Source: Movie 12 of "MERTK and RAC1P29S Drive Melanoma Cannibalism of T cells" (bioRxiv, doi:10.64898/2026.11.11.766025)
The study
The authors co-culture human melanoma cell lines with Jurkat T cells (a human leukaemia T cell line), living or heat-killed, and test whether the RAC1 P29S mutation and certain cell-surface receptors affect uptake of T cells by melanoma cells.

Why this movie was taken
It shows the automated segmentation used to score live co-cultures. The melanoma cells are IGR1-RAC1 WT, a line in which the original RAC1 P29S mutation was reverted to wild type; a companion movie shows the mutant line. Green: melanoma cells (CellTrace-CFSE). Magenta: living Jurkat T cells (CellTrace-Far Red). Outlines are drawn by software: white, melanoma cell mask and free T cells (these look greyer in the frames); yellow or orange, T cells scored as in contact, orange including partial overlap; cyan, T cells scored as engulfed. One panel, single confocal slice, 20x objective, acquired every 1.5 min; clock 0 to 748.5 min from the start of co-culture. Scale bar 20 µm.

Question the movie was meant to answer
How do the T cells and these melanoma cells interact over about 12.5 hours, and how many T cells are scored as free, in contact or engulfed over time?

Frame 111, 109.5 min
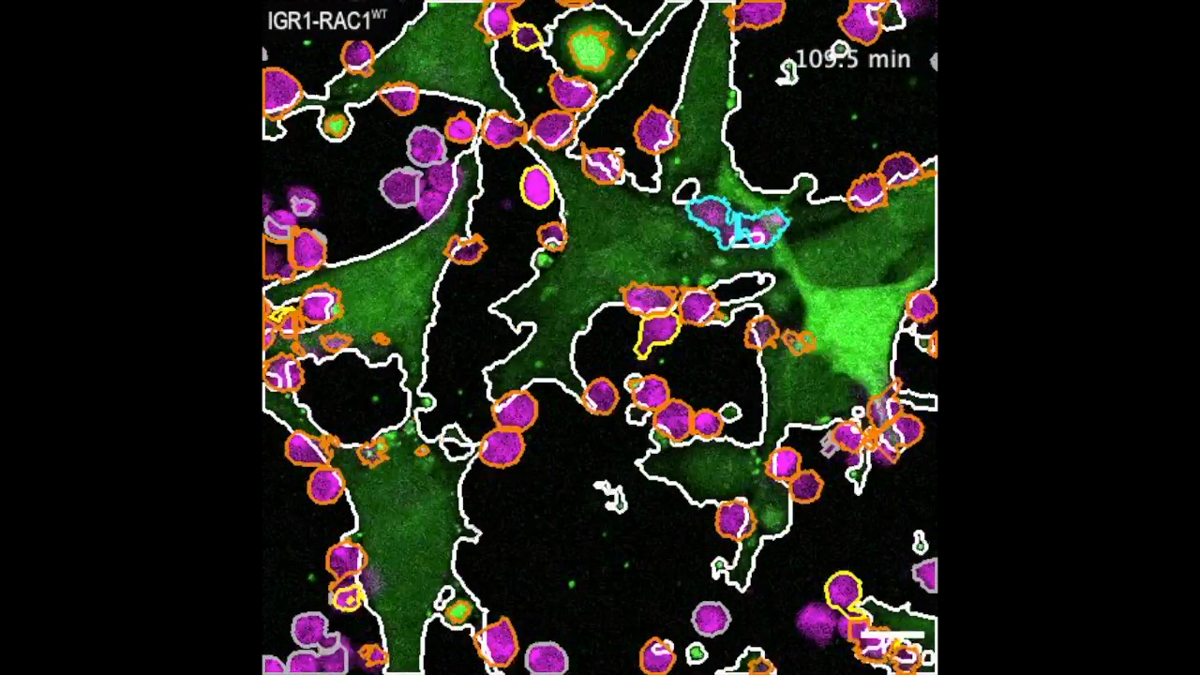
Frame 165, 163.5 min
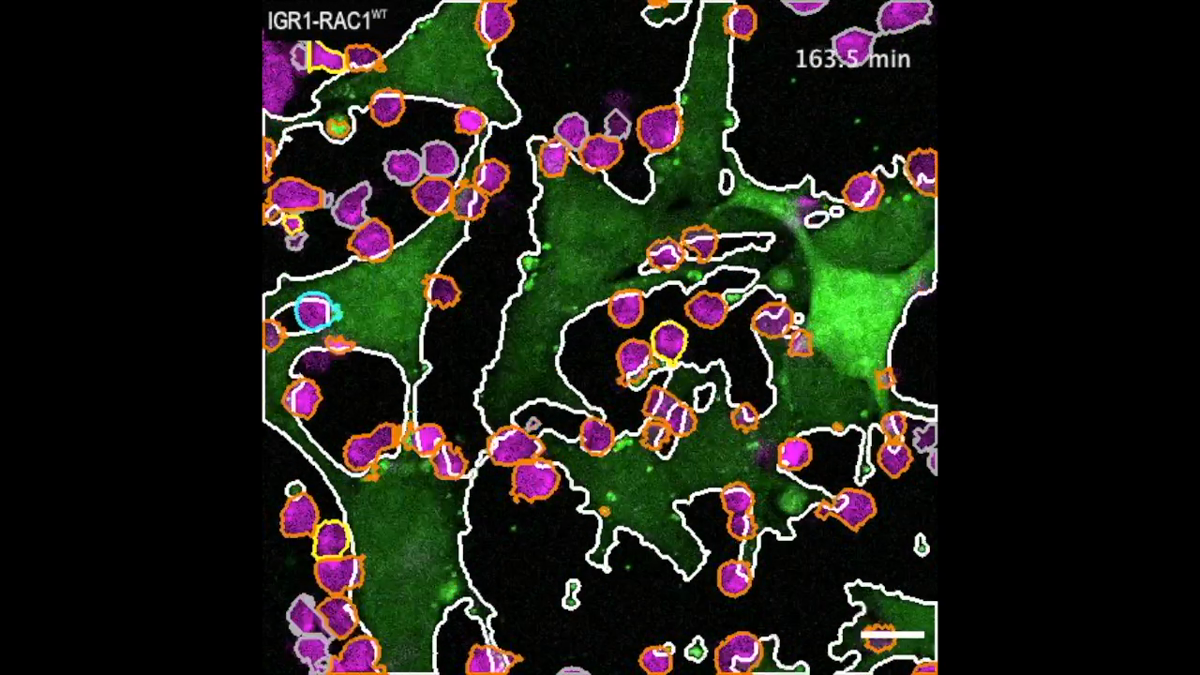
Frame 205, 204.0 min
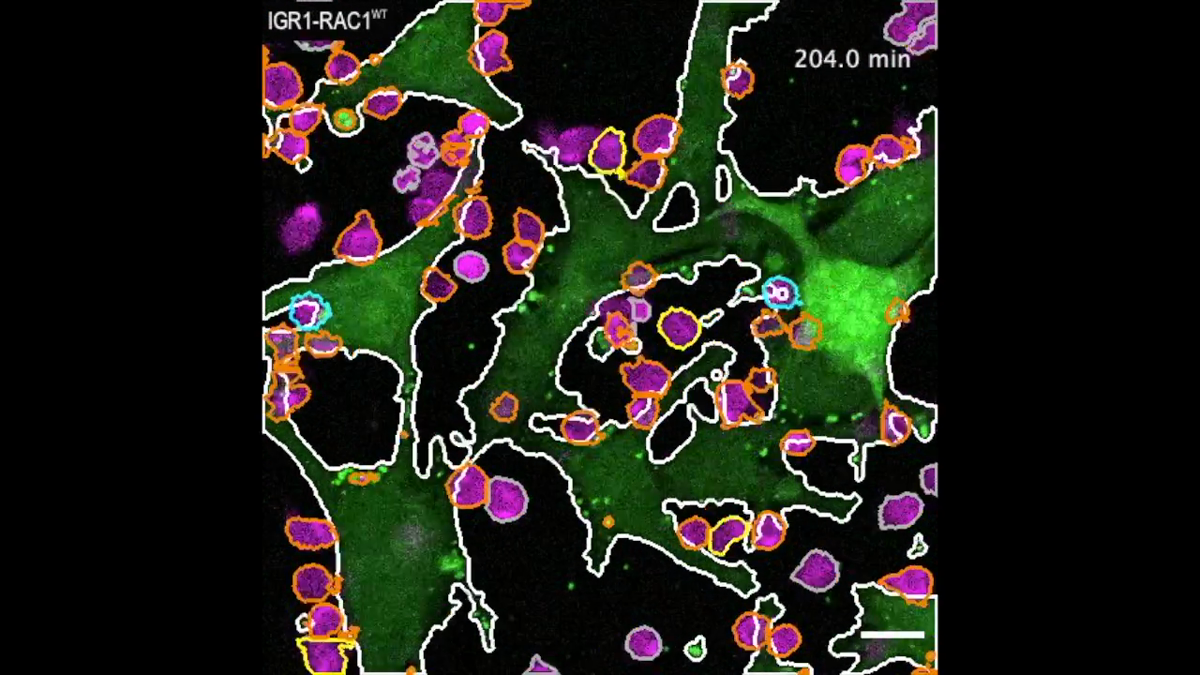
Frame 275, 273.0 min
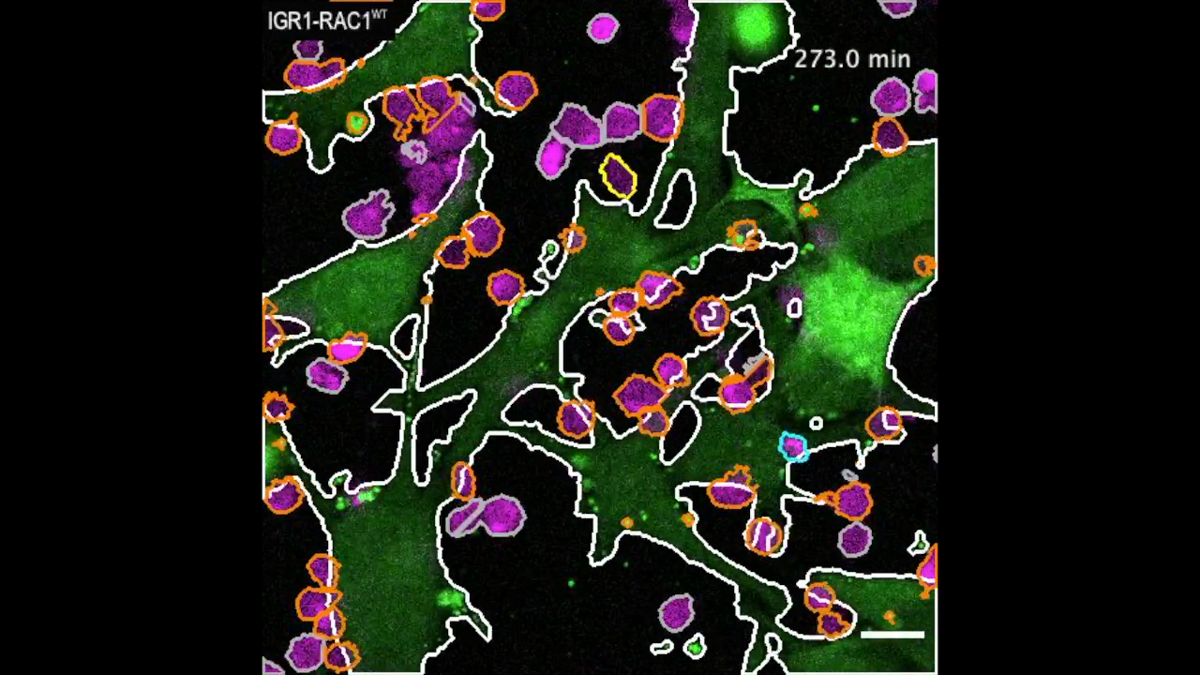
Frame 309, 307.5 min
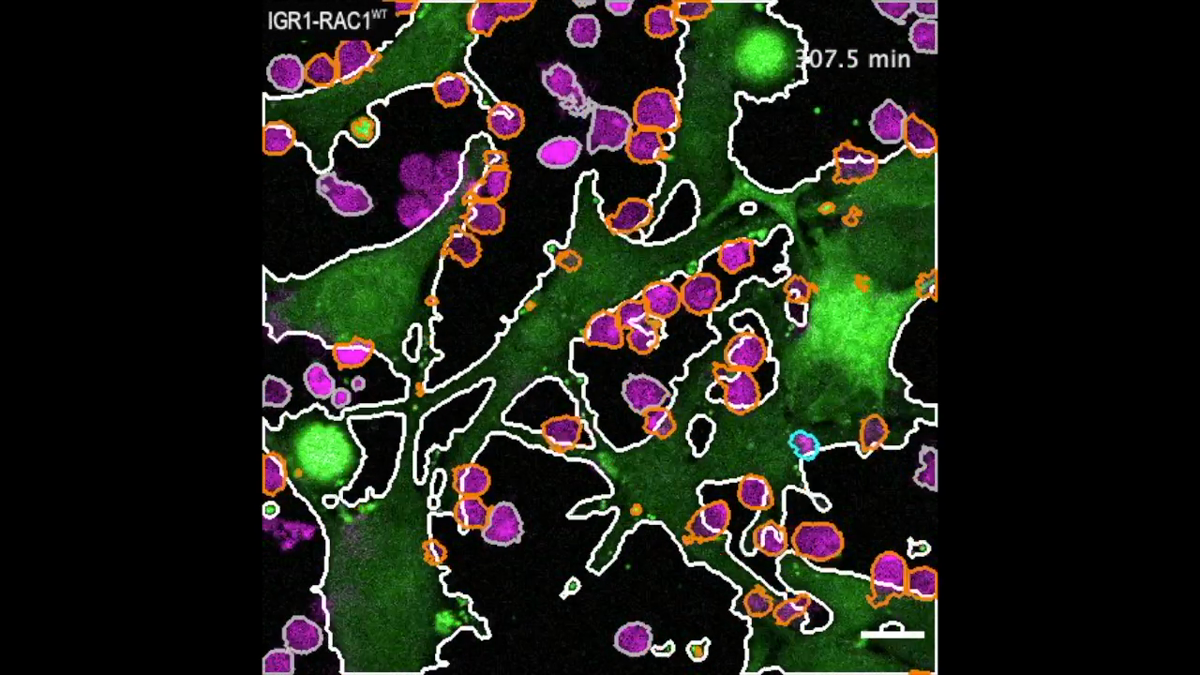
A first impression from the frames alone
Bright melanoma-dye puncta mark the faces where T cells are held longest. Seen: in the close-ups, small bright melanoma-dye grains lie against the inner side of the notch T cell at 84, 105, 109.5, 127.5, 147, 192, 204 and 211 min. Grains also lie inside or beside the engulfed outline at the left cell's lower corner at 339, 363, 384 and 405 min, and beside later T-cell signals there through 748.5 min. Most brief contacts in the same close-ups lack them. Known: T cells can pull material from partner cells, and phagocytes gather vesicles and membrane around prey. Inference: these could be trogocytosis, vesicles delivered to a closing cup, contact-induced blebs, or pre-existing adhesive debris that snags T cells. If grains form after contact, they would be a marker of strong engagement that the three-way score ignores.

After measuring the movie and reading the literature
Green grains do not mark long T-cell contacts
Bright green grains really do sit against two long-held T cells, but only 2 of 38 contacts longer than two hours had such a grain for a substantial share of the time, no more often than brief contacts, and similar grains are scattered along empty cell edges.

The tests that would decide what the grains are cannot be run on these movies: no membrane or death marker, no z-stack, and outlines over much of every contact face. What can be tested is whether green grains mark the longest contacts, and that test came out against the claim.

The grains themselves are real. In the left melanoma cell's notch a bright green body lies on the inner face of a T cell from about frame 85 to 225; at the cell's lower edge another lies between T cell and melanoma cell from about frame 309 and persists nearly to the end.

The two sites disagree about order. The notch grain was visible at frames 57-63, before its resident T cell docked at 83-87, although an earlier T cell had covered the spot. The edge grain brightened about 130 minutes into contact, then stayed behind when that T cell moved off. No green was seen leaving with a T cell at either site, which argues against trogocytosis.

I linked T cells into 638 contact tracks. A distinct grain was beside the T cell in over 30% of frames at about 2 of 38 contacts longer than two hours (5%), against 8% of 287 contacts of 6-15 minutes. Of the 22 longest, only the reader's two sites qualify; 15 had a grain in 5% of frames or fewer. Strict grain density along margins overlapped across all dwell classes, and at frame 1, 40 of 50 strict detections were away from T cells.

Some measurements lean the other way. Loose detections were denser beside T cells than away and rose during long contacts; contact length correlated weakly with grain fraction (0.30), perhaps because short tracks often score zero, which I did not test; mutant Movie 11 showed a rise with dwell. Inspection showed many loose hits to be outline halos or cytoplasm texture. Both grains are also larger than typical free debris.

Overlay-free Movies 4 and 7 show green debris floating, stuck to melanoma cells, and lying against both living and heat-killed T cells from the start (by eye).

I infer, at about 65%, debris or shed blebs lodged where T cells also collect. A contact-raised bleb, known in hepatocytes engulfing T cells, remains possible, most plausibly at the lower edge. Figures 2, S2 and S3 and the searched text and supplement do not discuss the grains. Interest is low.

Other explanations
1. Melanoma bleb or ruffle raised by T cell contact (about 22%). For: late, crescent or multi-lobed edge grain; the notch grain follows an earlier T cell's visit; loose density rises during contact. Against: 20 of the 22 longest contacts lack a sustained grain; grain stays after the T cell leaves.
2. T cell trogocytosis (about 3%). For: dye lies between the cells. Against: no green seen leaving with a departing T cell at either site (n=2); similar grains lie against heat-killed T cells, which cannot actively take membrane (established knowledge).
3. Internal vesicles delivered to a closing cup (about 5%). Against: at f417-465 the edge grain sits in the dark gap outside the cytoplasm. A single plane cannot exclude this.
4. Overlay, compression or bleed-through artefact (about 5% for these two grains). Many detector hits are halos, but these grains are clear of outlines at f79-81, f321-325 and f421-461.
5. Grains snag T cells and lengthen contact: possible at the notch (n=1); not supported by the flat dwell counts. It is compatible with the debris reading.

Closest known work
Nearest opened: PMC7057271. Hepatocytes form blebs around live CD4 T cells, including Jurkat experiments, during engulfment. Same: engulfing-cell protrusions at a living T cell, as in rival 1. Differs: bleb identity shown by electron microscopy, and engulfment follows. Nothing established here is left as new; only an unproved possibility of a long-lived bleb at one site.
PMC4324967 (opened): T cells take melanoma membrane by antigen-specific trogocytosis; the live imaging was of T-cell-to-T-cell transfer in minutes. Differs: specific CTLs and membrane dye.
Abstracts only: PMC9632905 (actin and phosphoinositides at prey in senescent tumour cells), PMC6461924 (tumour cell blebbing and vesicle shedding), PMC11967428 (breast cancer cells trogocytose T cells).

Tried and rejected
- Same field without outlines: Movie 7 is a different field.
- Loose detector, 77 hits per frame, many on halos and texture; replaced by a size-and-contrast filter for the conclusion.
- Movie 11 dose response rejected after viewing its hits.
- Before/during/after rise reported but not trusted, because halos exist only while a T cell is outlined.
Not run: a frame-number-matched test of the 0.30 correlation; counts in Movies 4 and 7 (brightfield merged in); an outline-occlusion simulation. T cell tracks use nearest-neighbour linking and may swap neighbours, so long dwell can be several cells in turn. Scale (about 3 µm grains) was estimated by eye from the bar.

